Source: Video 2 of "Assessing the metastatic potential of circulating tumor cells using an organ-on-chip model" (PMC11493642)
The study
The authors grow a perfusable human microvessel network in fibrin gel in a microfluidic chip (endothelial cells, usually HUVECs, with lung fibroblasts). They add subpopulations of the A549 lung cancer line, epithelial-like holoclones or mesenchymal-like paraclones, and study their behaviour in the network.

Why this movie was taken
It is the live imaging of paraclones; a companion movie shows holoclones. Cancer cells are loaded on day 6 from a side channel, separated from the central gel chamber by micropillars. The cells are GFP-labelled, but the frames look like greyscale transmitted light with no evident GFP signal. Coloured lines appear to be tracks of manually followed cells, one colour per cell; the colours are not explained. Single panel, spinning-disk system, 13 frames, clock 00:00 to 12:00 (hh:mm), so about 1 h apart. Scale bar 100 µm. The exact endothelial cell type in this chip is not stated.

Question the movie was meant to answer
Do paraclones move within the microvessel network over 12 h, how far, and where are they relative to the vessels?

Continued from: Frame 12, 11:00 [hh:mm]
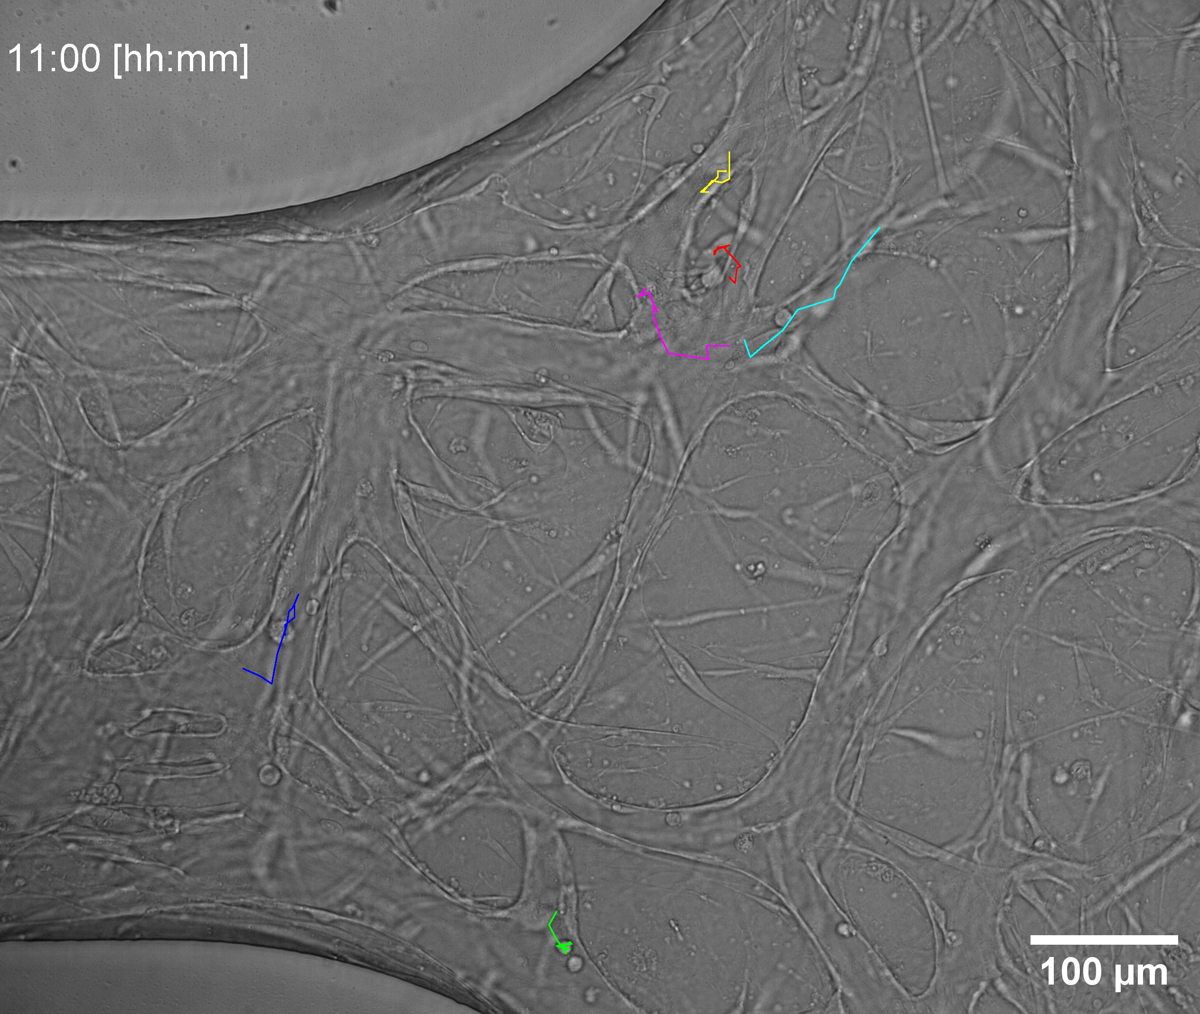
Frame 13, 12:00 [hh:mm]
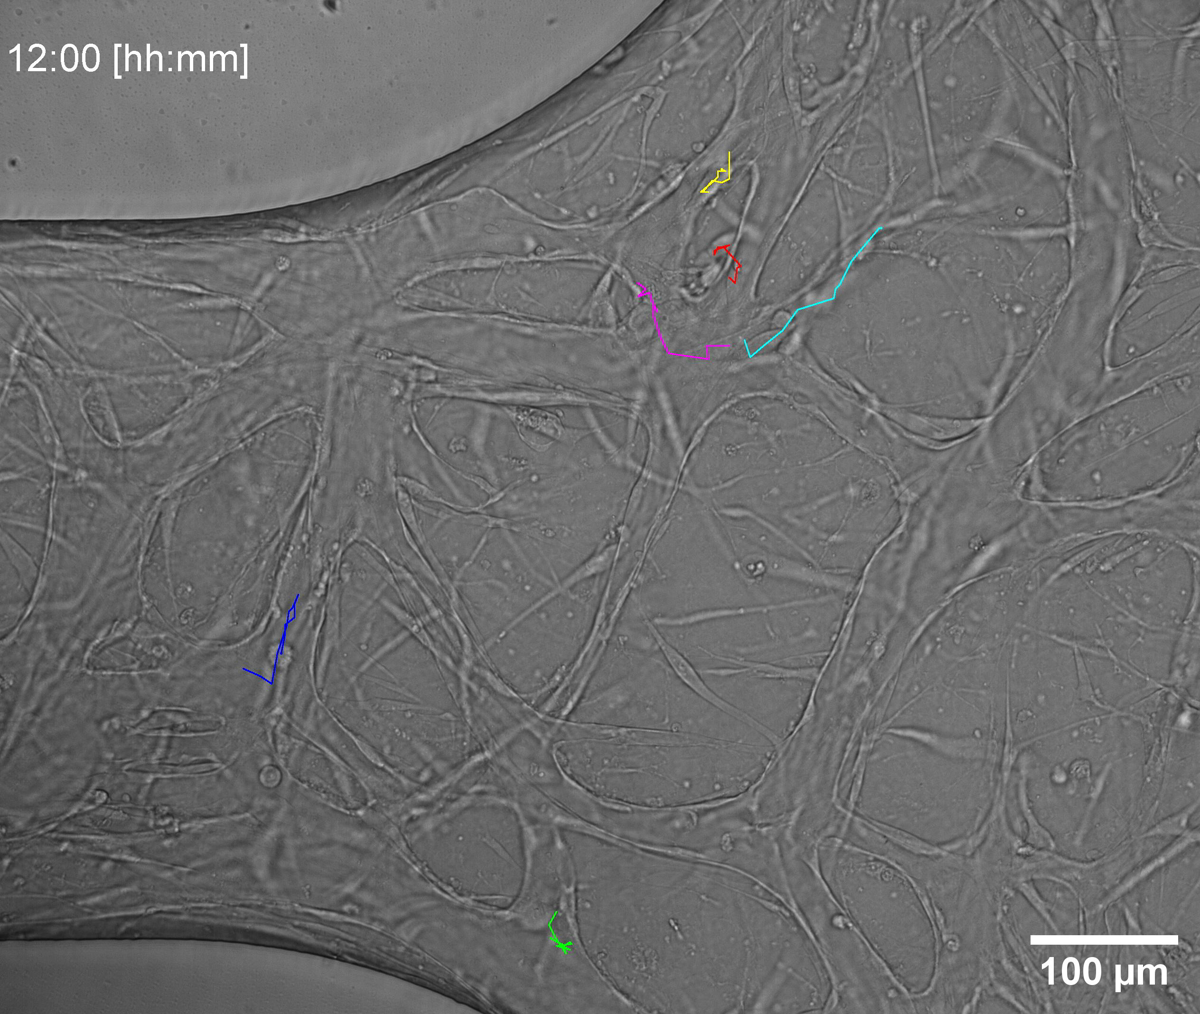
The tracked paraclones end the movie mostly stalled. The branch cell holds position, its former neighbour takes only a few micrometres' step, and the two above barely move. The entry cell retreats another 15 µm or so, so its net displacement is only about 30 µm, against roughly 120 µm for the branch cell and 75 µm for its neighbour. Migratory capacity therefore differs widely between cells, probably through adhesion and polarity.

Round, loosely held cells are less settled. Both members of the pair formed at the lowest tracked site are gone, although the wall and small bodies beside them remain in focus; they probably detached or moved off, and the last step drawn there has no visible cell under it. The round, granular cell near the upper micropillar makes its longest move, about 60 µm toward the entry and away from the wall, if it is the same cell. That would bring its path since 09:00 to roughly 130 µm, more than any tracked cell covers in 12 h net. Such speed without spreading suggests passive drift, though fast amoeboid crawling or a new arrival is possible.

The bead-like remnant of the probably dying far-side cell stays in place. Small gel islands near the entry end shorter and thinner. Over 12 h, the tracked paths mostly follow vessels, but luminal position and extravasation remain unproven.

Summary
Endothelial cells have built a branching tube network in fibrin, and the paraclones use it as a substrate and as a set of paths. Cancer cells start round at 00:00, about ten packed at a vessel junction. By 01:00 some lose their round outline, and by 03:00 few round cells remain there: most have probably attached and flattened, helped by weak cell–cell adhesion, though some may have left focus. Two former neighbours, nearly touching at 00:00, lie about 30 µm apart at 01:00, 120 µm by 05:00 and 170 µm by 10:00, one along a narrow branch with other cells trailing behind it, the other to the opposite wall. Migration comes in bursts: the branch cell advances until 05:00, slows by 07:00, restarts by 08:00 and stops after 10:00. The entry cell turns at 02:00, travels one way until 07:00, then backs up. Others barely leave their starting place. The lowest lodged cell probably divides between 08:00 and 09:00, giving two smaller cells that are both gone at 12:00. A cell of unknown type in the far-side vessel rounds up, blisters at 10:00 and breaks into a bead cluster, so it probably dies. Adhesion, contractility and polarity probably set the differences in movement. The endothelium keeps the overall layout while small gel islands near the entry shrink.

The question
The movie answers this partly. Paraclones do move: comparing 00:00 with 12:00, the branch cell ends about 120 µm from its start, its former neighbour about 75 µm and the entry cell about 30 µm, although its to-and-fro path totals roughly 125 µm. The other three tracks end within about 30 µm, the lowest with no visible cell at its last position. Field drift of about 6 µm, nearly all in the first hour, makes the shortest steps uncertain; flattened cells are hard to see at their track ends, and six selected cells may not represent the population. In the companion holoclone movie, the farthest of six tracked cells ends about 50 µm from its start and the rest within about 30 µm, so two far-moving paraclones, not the typical cell, make the difference. Tracks mostly follow vessel outlines (03:00, 07:00, 12:00), but one transmitted-light plane cannot separate lumen, wall and adjacent gel, so intraluminal position and extravasation remain unproven.

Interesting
First, the two cells leaving the junction move in opposite directions. Contact repulsion could start this, but branch geometry may explain it equally well. Confidence is high for the separation, low for the cause. Tracking many pairs, against isolated cells at similar junctions, would test it.

Second, unspread cells behave very differently. The roundish entry cell shuttles along its vessel, while a round neighbour, left from a clump by 02:00, stays within several micrometres of its place. A round, granular, untracked cell near the upper micropillar covers roughly 130 µm from 09:00 to 12:00, if it is one cell. This could be amoeboid crawling, or loose drifting beside an anchored cell. Confidence is moderate for the contrast, low for the mechanism. Flow-tracing beads, faster imaging and ROCK or integrin inhibition would help, provided endothelial effects are controlled for.

Third, small gel islands near the entry shrink between 03:00 and 12:00, one from about 100 to 70 µm long and another from about 85 to 67 µm. Neighbouring lumens may be widening and merging. Confidence is moderate that this is real, since the borders stay crisp, and low for the cause. Confocal stacks of labelled endothelium and lumen dextran, with and without cancer cells, would show whether it is tumour-dependent.

